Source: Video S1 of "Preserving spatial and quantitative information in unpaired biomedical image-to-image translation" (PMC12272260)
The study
The authors test a neural network, STABLE, that converts images of one type into another after training on unpaired images. Here it converts images of neurons with the calcium sensor GCaMP in the cytosol into images as if GCaMP were in the nucleus.

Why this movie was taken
It shows the network applied to a calcium recording. The animal is a live, paralysed, agarose-embedded Casper zebrafish larva, 4-5 days old, with neuronal GCaMP (GCaMP7a or RiboL1-jGCaMP8m; which one is not stated), filmed in the brain by confocal microscopy and denoised by software. By the colours of the matching figure, red is the recorded cytosolic GCaMP (brighter when calcium rises) and cyan is the computed nuclear GCaMP, not a second recorded label. Single overlay panel. Cytosolic recordings were taken at 0.58 Hz (about 1.7 s per frame; 290 frames, about 8 min if none were dropped), 0.45 µm per pixel at 1024 pixels. No clock or scale bar is visible. The brain region is not stated.

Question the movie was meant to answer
How does the computed signal compare with the recorded one in position and in brightness over time?

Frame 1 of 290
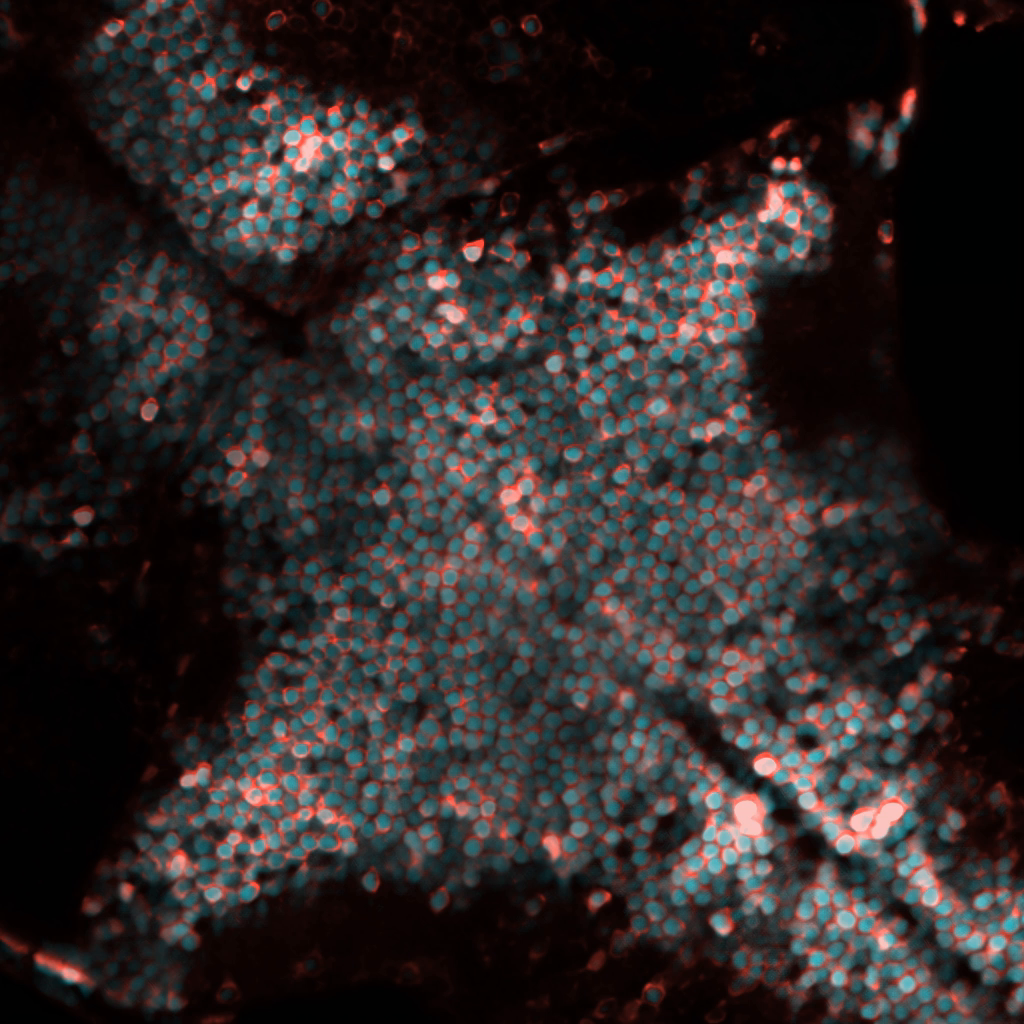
This is the brain of a live zebrafish larva, where thousands of neuronal cell bodies pack together, each with a large nucleus inside a thin shell of cytoplasm. When a neuron fires, calcium enters through voltage-gated channels and binds the calmodulin part of GCaMP, which brightens, then dims over roughly a second or more as pumps clear the calcium. Real nuclear calcium usually follows more slowly, entering through nuclear pores. Here the nuclear signal is computed from the cytosolic image, so it tests whether the network places a nucleus in each cell and preserves its activity; it does not measure nuclear calcium independently.

At the start, most neurons show a dim cytosolic GCaMP rim enclosing a computed nucleus, as expected for a sensor largely excluded from the nucleus. The cells form dense fields divided along a probable midline that opens into a narrow cleft at one end. The wing-shaped central field could be anterior hindbrain behind the midbrain tectum, but this is a guess from layout; "forward" here means along the midline away from that cleft. Scattered neurons and small clusters, including some beside the cleft, are much brighter, and there both signals overlap across the soma. These cells may be active, but they could also express more sensor or have GCaMP leaking into the nucleus; one frame cannot decide. Flanking areas with faint cytosolic signal and few computed nuclei may be neuropil, or tissue with little sensor. Transients in the coming frames will identify the active cells.

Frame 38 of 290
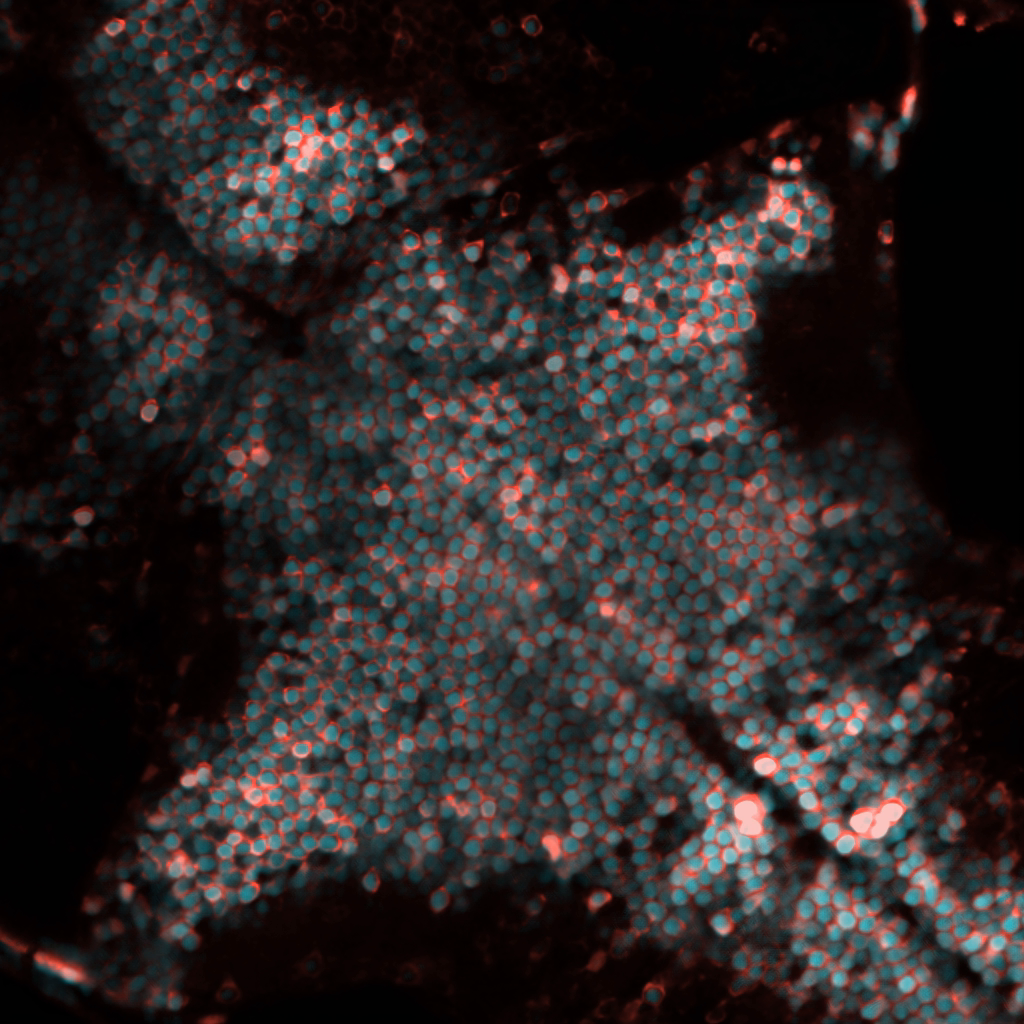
A burst confined largely to one half of the central field opens the recording, and the neurons then settle into firing on their own schedules. At about 3 s, within one sampling step, GCaMP rims brighten in nearly a quarter of the neurons in one half of the central field, against about 3% in the other, and in groups on both sides of the cleft. The responding cells lose about half their rise in the next step and are close to rest by 7 to 9 s. So sudden an onset suggests shared synaptic drive, perhaps sensory or motor, that then stops while pumps clear calcium.

In the small cell group ahead of the central field, several somata that began bright also dim within about 10 s. Near the front edge of the neighbouring dense group, one neuron brightens at about 43 s and soon fades. A few cells by the midline end the interval brighter. The cell mosaic holds its position, so these changes reflect calcium rather than sideways movement.

In the neurons that burst, dim or flash, the computed nuclear signal rises and falls with the cytosolic one, so the network carries activity as well as position.

The brightest cells beside the cleft stay bright for nearly the whole minute, which favours high sensor level, nuclear filling or sustained high calcium over brief transients.

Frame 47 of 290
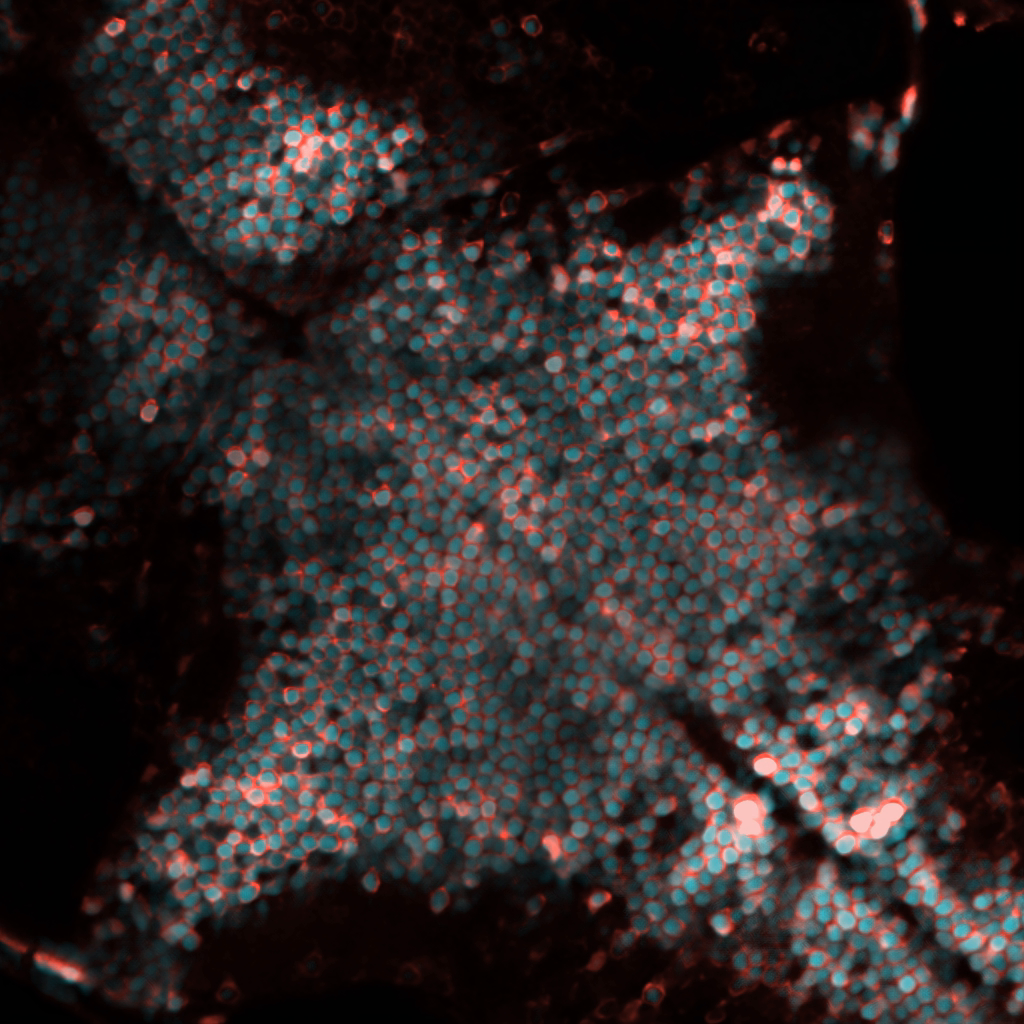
The midline neurons that had become bright by the last note are now falling quiet while others take over, so activity is passing between scattered cells without a shared rhythm. In the central field, one brightened neuron beside the midline fades within about 5 s and a small cluster nearby dims more gradually, consistent with firing ending and pumps lowering calcium. A neighbour lights up by about 69 s and is bright at 79 s. That is long for a single brief transient, so it probably fired repeatedly. Farther forward, a neuron bright for most of the interval drops between about 76 and 79 s.

In that forward neuron, the computed nuclear signal falls with the cytosolic one, supporting the earlier reading. The newly lit cell is mainly a cytosolic patch with no clear nucleus of its own; perhaps the optical section grazes its soma, leaving the network no rim to fill.

The persistently bright cells beside the cleft do not change.

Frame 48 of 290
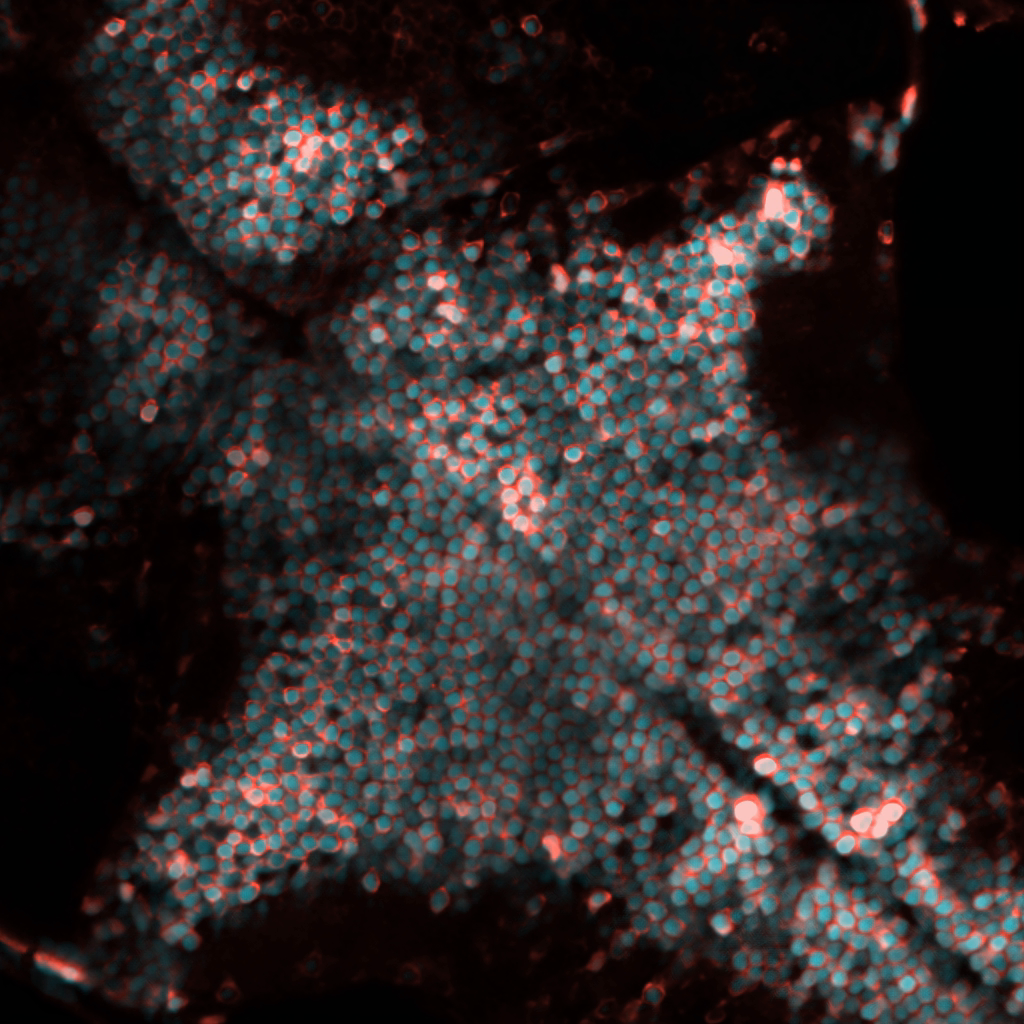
A second coordinated burst interrupts the scattered firing, this time in the half of the central field that stayed quiet at about 3 s. Between about 79 and 81 s, within one sampling step, a tight cluster of about six neurons beside the midline brightens together. Cells farther forward and a few at the lateral tip of the same side brighten too. In the central field about a third of the neurons on that side respond, against about 4% across the midline. The cell mosaic holds its position, so calcium entry explains this better than a tissue shift. The near-simultaneous, one-sided onset suggests shared synaptic drive, perhaps from a sensory input or a motor command, which a paralysed larva can still generate. Any order of recruitment within 1.7 s is invisible.

The cytosolic patch that lit up by about 69 s is fading as its neighbours fire, so it did not join the burst.

In the cluster, the computed nuclei brighten in the same frame as their rims, so the network carries a sudden onset over without visible delay; real nuclear calcium might lag. In the brightest lateral somata both signals merge, obscuring the nuclear boundary.

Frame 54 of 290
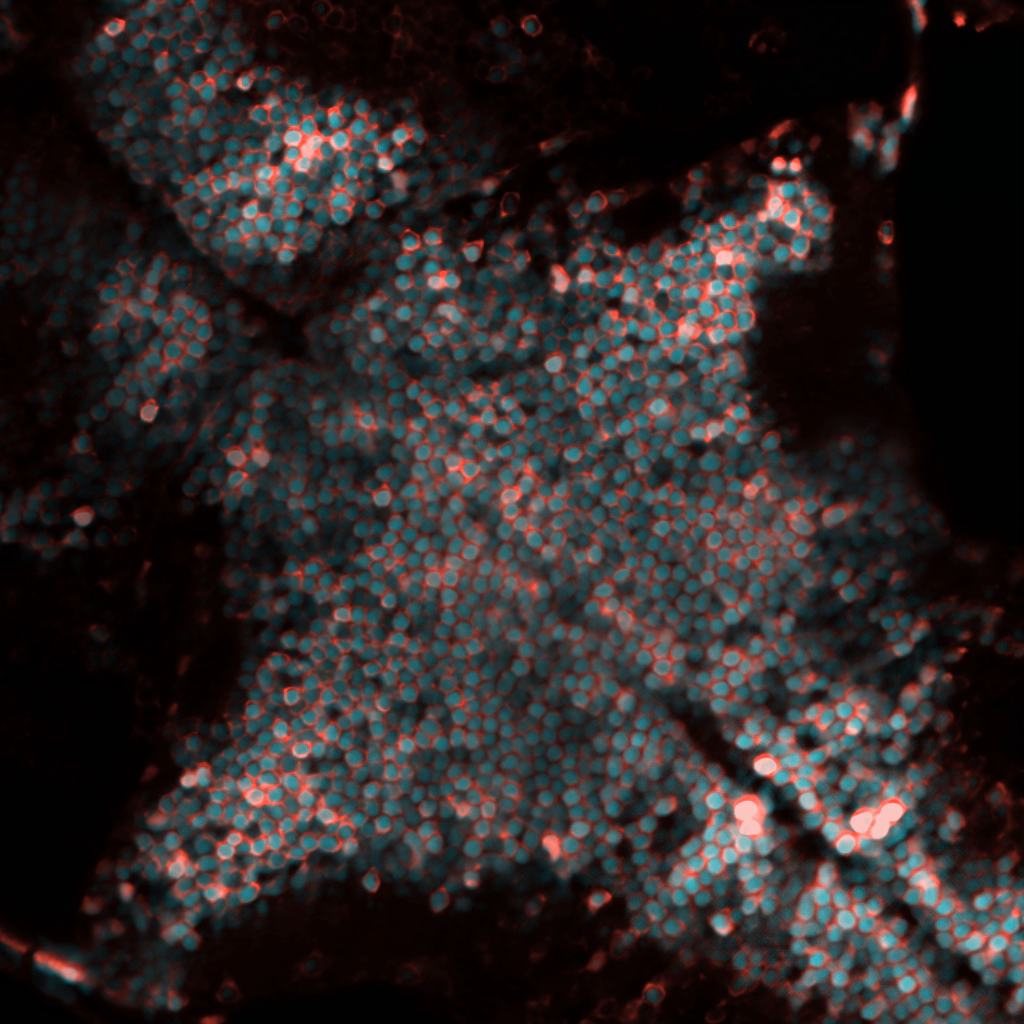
The burst is winding down, but not all at once. The midline cluster stays bright for about 2 s, falls by nearly half by about 85 s, then fades unevenly until about 91 s, when only weakly raised rims remain. Forward partners and the brightest somata at the lateral tip also dim. A decline of several seconds outlasts a single GCaMP transient, so these cells probably kept firing at a falling rate; slow calcium clearance could contribute.

Meanwhile, a small group farther back, at the lateral edge of the same side, brightens at about 85 s, spreads to neighbouring cells or processes by 86 s and largely fades by 88 s. Its onset, a few seconds after the burst, could reflect a second recruited group or independent activity; order alone cannot show a connection.

In the midline cluster, computed nuclei dim alongside their rims, so the network follows the decay as well as the onset. In the lateral group the computed nuclei brighten too, by about half as much as their rims, much as in other active cells here. The most intense patch has no dark nuclear centre in the cytosolic image, perhaps because it includes neurites or grazed somata, yet the network draws one elongated nucleus there.

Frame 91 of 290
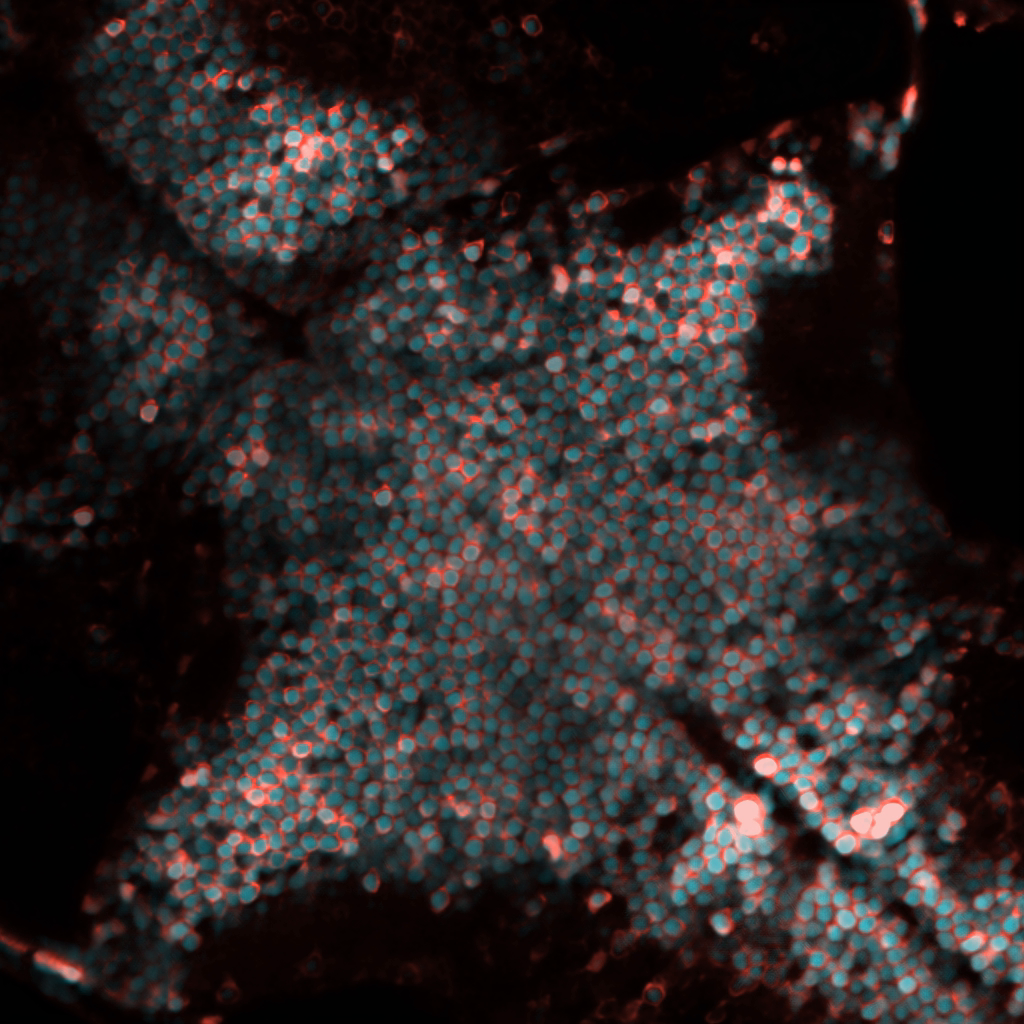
The brain keeps calling on the same cells: the midline cluster from the one-sided burst, faded by about 91 s, brightens again at about 114 s, when half of its cells take part at a little under half the strength of the burst. It flickers on more weakly at 124 s, then drops back by about 134 s. A further weak rise comes near 152 s. Repeated recruitment suggests these neurons share inputs or connections, though the uneven timing shows no rhythm.

Other neurons keep their own schedules. A forward pair loses its bright signal by about 102 s, while a soma nearer the lateral tip brightens then and again at 124 s, probably through repeated firing. Near 138 s a modest group in the opposite half of the central field rises while the cluster is quiet. The lateral-edge group farther back brightens at about 112 s, one step before the cluster, and again at 145 s with little cluster activity. The first could be linked or coincidental; the second favours independent activity.

Computed nuclei brighten within the reactivated midline rims, but the 145 s lateral patch is a bright crescent of cytoplasm with almost no change in its computed nucleus.

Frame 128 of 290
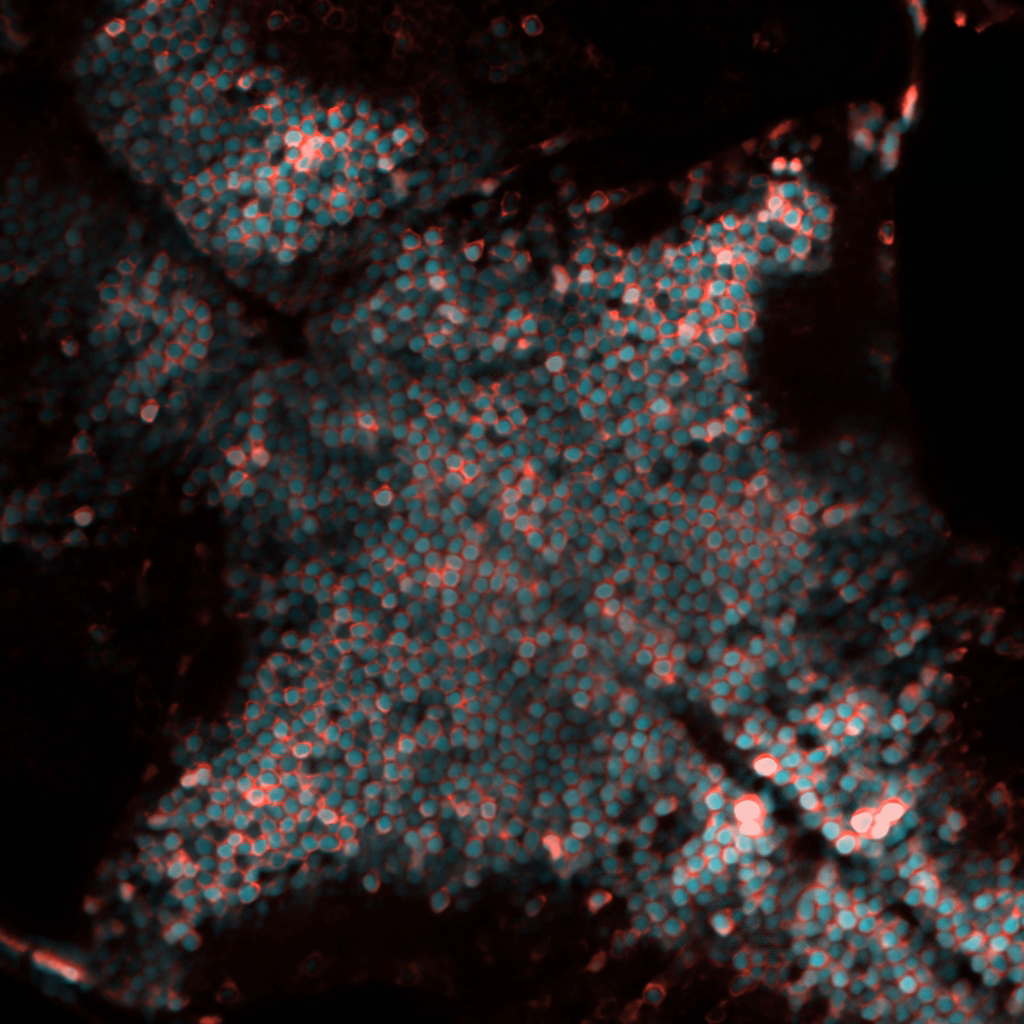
The midline cluster is recruited again, supporting the idea that its neurons share inputs or connections. It brightens strongly at about 166 s, is dim at 176 s, and rises more weakly at about 209 s before easing by 219 s. Several forward somata on the same side are also brighter at 166 s and dimmer at 176 s, resembling the earlier burst. The episodes differ in strength and are unevenly spaced, which suggests intermittent drive rather than a fixed rhythm.

Close neighbours can follow a different schedule. A soma just beside the cluster shows a brighter cytosolic rim at 176 s, when the cluster is quiet, and again at 219 s. Across the midline, a neuron that was diffuse at 155 s ends clearly brighter. Physical proximity alone therefore does not determine when cells fire.

The computed nuclei in the cluster brighten and dim with their rims, while resting neighbours keep steady nuclei, so the conversion still preserves cell-by-cell differences. The brightest cells beside the cleft remain unchanged after more than 3.5 minutes, making high sensor level or nuclear filling more likely.

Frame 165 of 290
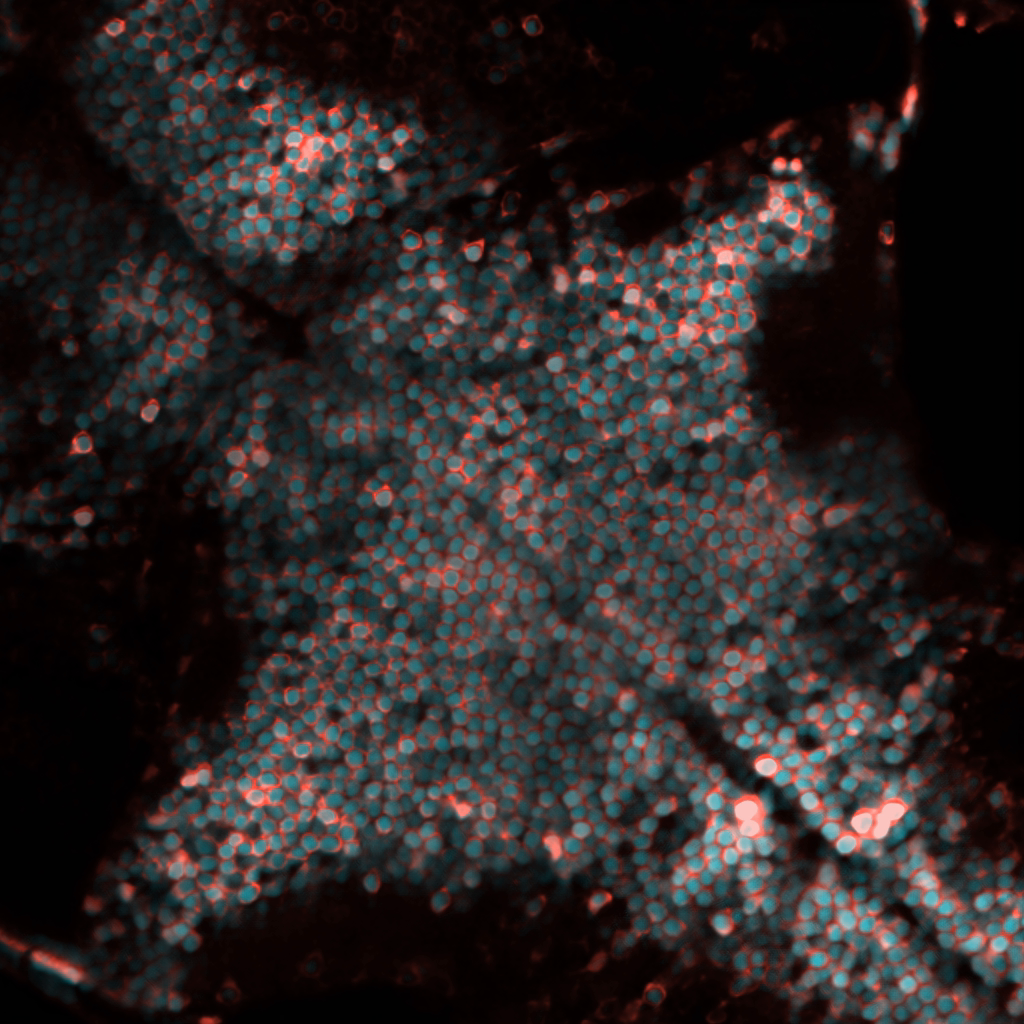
The midline cluster fires one clear further burst and otherwise only stirs. Its neurons begin to brighten at about 229 s and peak at about 231 s, at roughly half the strength of the burst at 81 s, then are back at rest by 240 s. A weaker, broader rise follows from about 267 to 272 s, with the cells quiet again by 276 s. With the earlier episodes at about 114, 152 and 166 s, the gaps are uneven and no steady period appears, so intermittent shared input or coupling within the cluster explains it better than a rhythm.

Other cells do not keep this schedule. Two neurons near the midline, one ahead of the cluster and one behind, fade by about 229 s, just as the cluster fires. Around 281 s, with the cluster at rest, a small group in the opposite half of the central field brightens, about 8% of the neurons there against 1% on the cluster's side. An isolated neuron on that opposite side is also clearly brighter by 283 s.

At about 231 s, computed nuclei in the most active cluster cells brighten and partly merge with their rims, then separate as calcium falls, so the conversion still follows repeated activity.

